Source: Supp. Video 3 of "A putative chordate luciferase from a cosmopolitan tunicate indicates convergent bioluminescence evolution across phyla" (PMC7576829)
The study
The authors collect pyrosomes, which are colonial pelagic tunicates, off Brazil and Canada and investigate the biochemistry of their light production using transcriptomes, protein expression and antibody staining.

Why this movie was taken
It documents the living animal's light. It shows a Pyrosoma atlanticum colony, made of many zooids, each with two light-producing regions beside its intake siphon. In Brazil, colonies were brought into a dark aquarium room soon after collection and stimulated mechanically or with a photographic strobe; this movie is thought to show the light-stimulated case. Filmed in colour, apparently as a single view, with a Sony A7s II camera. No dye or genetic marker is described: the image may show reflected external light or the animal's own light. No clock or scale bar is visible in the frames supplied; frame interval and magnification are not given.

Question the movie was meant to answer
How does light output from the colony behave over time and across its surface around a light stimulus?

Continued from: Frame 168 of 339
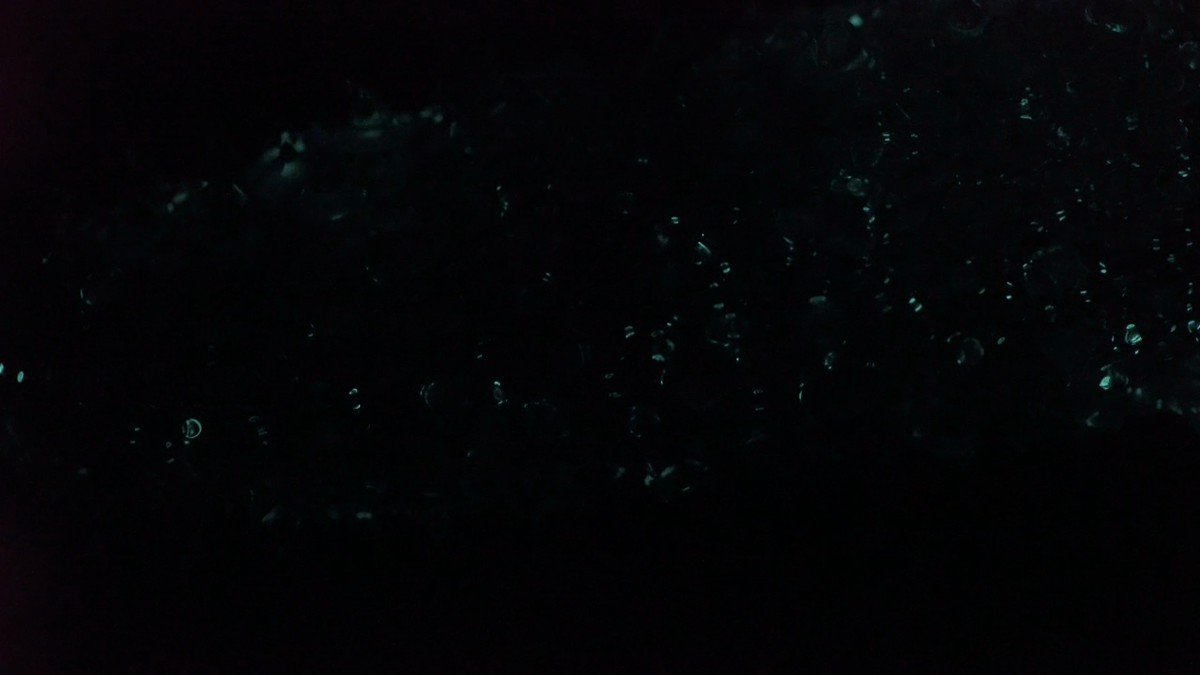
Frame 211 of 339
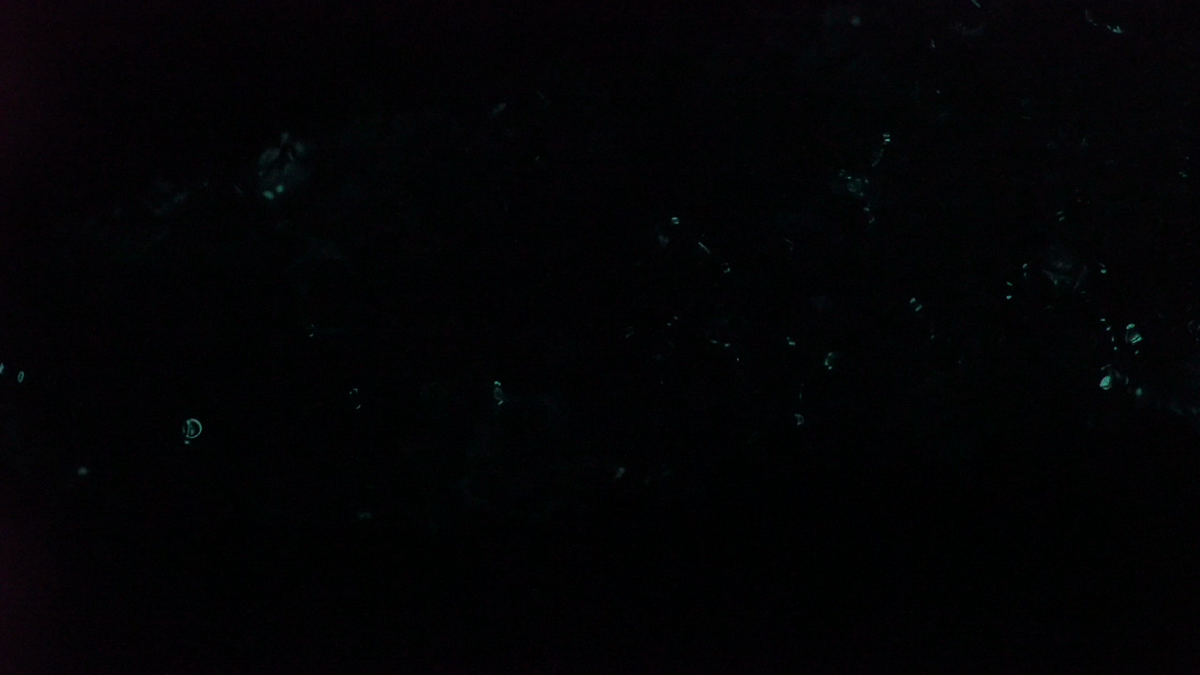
Most zooids have now shut down their light, so the colony is in the late tail of its response, with only about 70 sources still emitting, a third of those lit at the start. The loss is gradual. At the denser end pair after pair dims to nothing, and near the upper margin toward the sparser end the row fades until mainly one rounded patch remains. The pair at the extreme sparser end also wanes, both members together, which again fits one zooid controlling both organs. By contrast, the ringed dome loses little, while a bright source near the denser end's lower margin strengthens a little before losing about a quarter of its peak signal, so zooids differ in when they stop or how fast their light chemistry decays.

Activation has not ceased entirely. A pair at the lower edge of the rounded patch brightens, a small spot near the lower margin at the sparser end emerges early, and a diffuse dome among the surviving pairs at the denser end brightens late. The dome's neighbours were already glowing and mostly steady or fading, so delayed individual firing seems likelier than fresh recruitment, though a response to their light is not excluded. No wave follows.

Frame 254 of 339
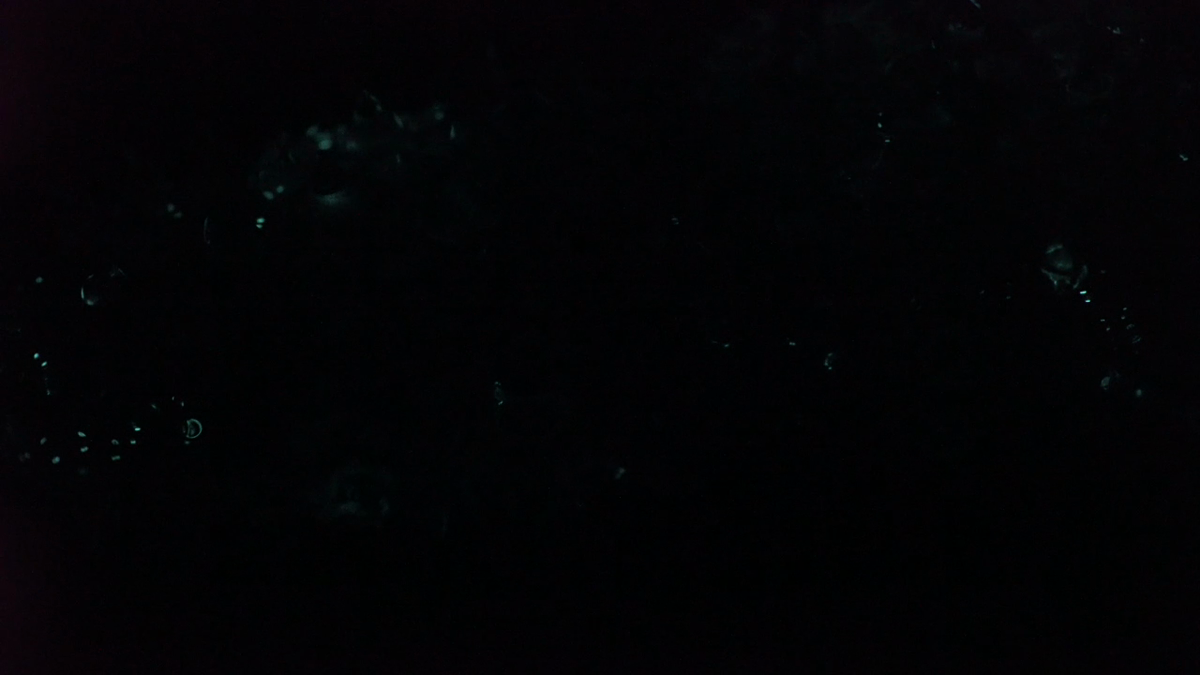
The colony is no longer simply running down: after a first half of continued decay, dark zooids relight close together in time, mostly at the sparser end. All of these organs had glowed earlier and then been dark, typically for dozens of frames, so this is re-firing. Each brightens over roughly ten frames, against more than twenty for even the quickest fades, as expected if activation is faster than shutdown.

A patch near the sparser end's upper margin starts first, about frame 234; some eight frames later lit pairs appear at the extreme end, and then closer to the ringed dome. The ringed dome itself weakens until just before the end, when it begins to recover, and a faint diffuse dome near the lower margin, nearer the middle, starts to glow. This order is the best hint yet of zooids recruiting neighbours by light; other work reports glow passing along colonies without connecting tissue [PMC9723572]. An unseen mechanical or light stimulus could also trigger them in turn, and the ringed dome's long glow had not lit these neighbours.

At the denser end, organs beside the diffuse dome brighten at almost the same time as the first patch. That near-coincidence at opposite ends fits a shared trigger or independent firing better than a relay between them. Most older sources midway along keep fading.

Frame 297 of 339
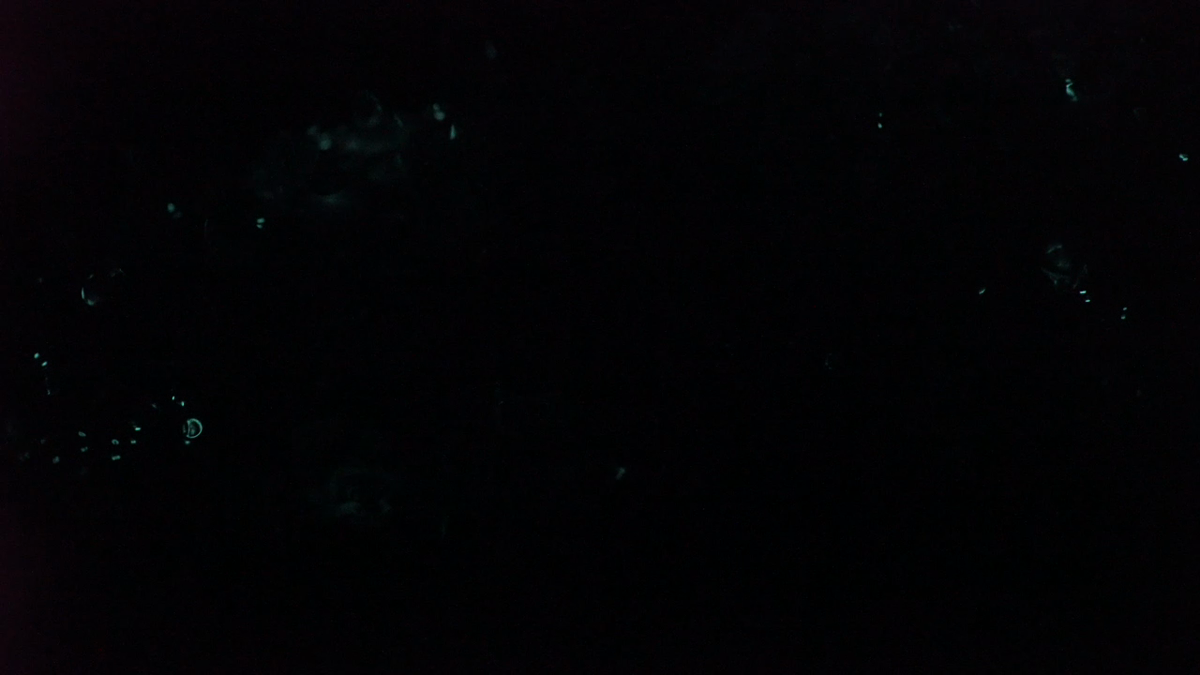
The renewed response spreads a little further, then decays. Pairs just above the ringed dome light within the first few frames and the ringed dome itself regains nearly its earlier brightness by about frame 272, so activation has moved in order from the extreme sparser end toward the interior. That supports local recruitment, although it stops there: apart from the faint diffuse dome near the lower margin, the middle of the colony stays dark, perhaps because the light was too weak or the next zooids were temporarily unresponsive. In the same early period several separate sources light at the denser end, near the upper margin, beside the diffuse dome and at the edge of view, too far away for a visible relay to explain them.

After about frame 265 summed light falls again. The outermost pairs, which lit first, lose a third to a half of their signal, while those nearest the ringed dome barely change. The patch near the upper margin fades unevenly: one pair at its lower edge dims almost to nothing, while another just beyond it remains lit and two sources at its opposite edge gain light. At the denser end, the diffuse dome fades, and sources midway along nearly vanish. Early firing followed by early fading fits each zooid running its own timed glow.

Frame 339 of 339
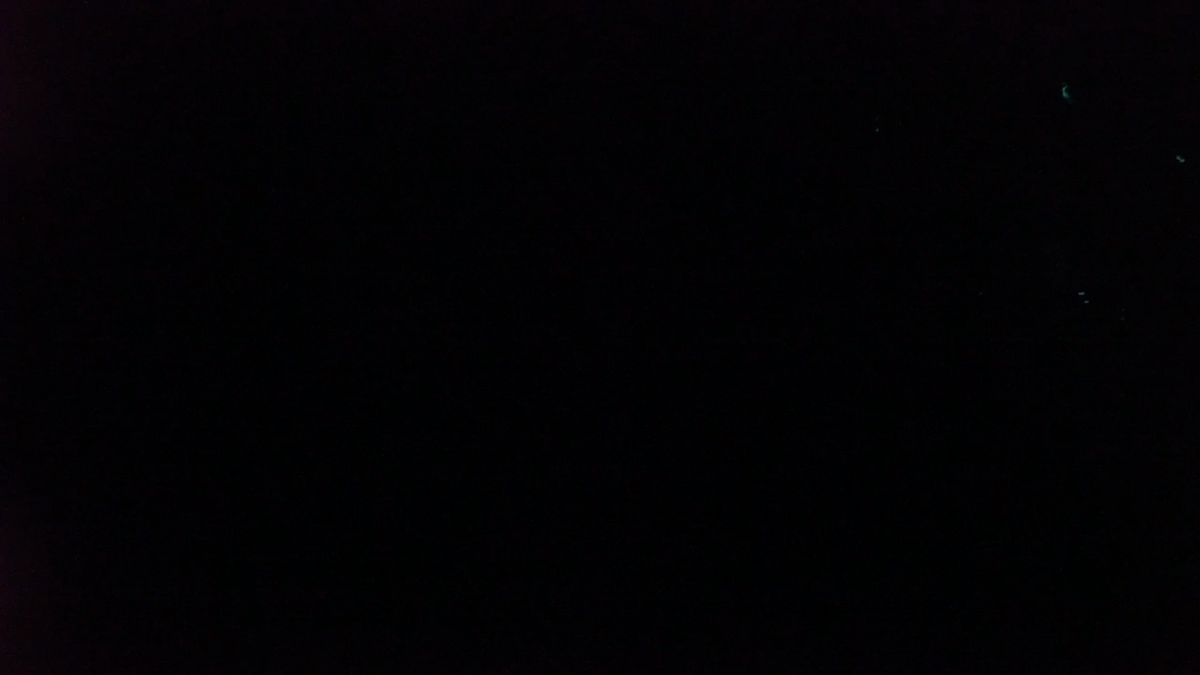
The zooids hold their glow for only the first few frames, and the near-total darkness that follows probably does not mean the colony has stopped emitting. Darkness sweeps along the colony from the sparser end. Organs at that end go first, including a source below the upper-margin patch and the dome nearest the end, then the inner pairs and the ringed dome by about frame 307, then the middle, the denser end's pairs near frame 315, and last the sources at its far edge. Each organ vanishes within a few frames, bright or faint, steady or fading, whereas even the quickest fades earlier took more than twenty frames. Several sources at the denser end then return dimly in the same places, and a lone source midway along also reappears.

Such an abrupt, ordered loss with partial return fits an object, perhaps an operator's hand, passing in front of the colony better than light chemistry running down. Coordinated inhibition followed by re-firing is possible, but nothing earlier in this colony behaved that way. The returning pairs show that some zooids at the denser end are still luminous. Whether the sparser end's renewed glow has ended cannot be judged, so the response's true endpoint is not recorded.

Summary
A pyrosome is a colony of zooids in a shared clear tunic. Each zooid has a pair of light organs, and earlier work found that glow can pass along a colony without connecting tissue [PMC9723572]. No clock is visible, so times are frame numbers.

External light dominates through frame 11, but organ pairs are visible from frame 1, with a tint that stays constant as the lamp brightens, so zooids were very probably already glowing. When the lamp goes out at frames 12–13, the same sources remain, nearly 700 in all. Summed organ light is level until about frame 30, rises about 30% to a peak near frame 65, then falls; half the organs have halved by about frame 119. Zooids dim at different times while a few relight, leaving about 70 sources by frame 211. From about frame 234 organs relight, mostly at the sparser end (opposite the end that the lamp lit least), with a few at the denser end; this renewal peaks near frame 263 and partly decays. The darkness that sweeps along the colony from frame 304 is probably obstruction. Throughout, the tunic domes stay in place, so emission changed without visible contraction.

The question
Partly answered. Over time, colony output rises slowly after the external light ends, peaks near frame 65, then declines gradually and unevenly, with a late renewal (frames 234–263). Across the surface, output is a mosaic: close neighbours tend to behave alike, but beyond a few organ spacings zooids brighten, persist or fade almost independently, and no wave crosses the colony. At the sparser end, relighting moves inward in order over about 26 frames, which suggests local recruitment, but a shared unseen stimulus is not excluded. In the study's movie that is probably the manually stimulated colony, glow does spread progressively from a first lit patch.

The movie cannot establish that light triggered the glow. The lamp in frames 1–11 may be the stimulus, but its onset is not shown, emission preceded lamp-off, and there is no unstimulated control. Latency and duration in seconds are unavailable, and the probable obstruction hides the endpoint.

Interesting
1. Zooids fire more than once. Every organ that relit after frame 230 had glowed earlier, was dark for a median of about 84 frames, and returned to about 90% of its earlier peak signal. Going dark therefore does not mean the light chemistry was used up; active shutdown is likelier, though recovery during the dark period is possible. Confidence: high in the event, moderate in the inference. Test: deliver paired local flashes at varied intervals while recording both sides of the colony.

2. The closest organs rise and fall together: traces of 213 nearest pairs correlate strongly (median about 0.8), while those of organs a few spacings away hardly do (about 0.15). This suggests control by the zooid as a unit. Confidence: moderate, since overlapping light inflates the closest pairs and not every pair is one zooid. Test: trace pairs at high magnification, then illuminate or block one organ.

3. Zooids fade at very different rates. The ringed dome stays almost level from frame 13 to 211, and nearby pairs are dark for about 90 frames beside it without being lit by it. Differences in shutdown, oxygen or repeated activation are possible; the ring may be tunic-refracted organ light. Confidence: high in the variation, low in the mechanism. Test: measure single-zooid decay under controlled oxygen, then compare luciferase content.

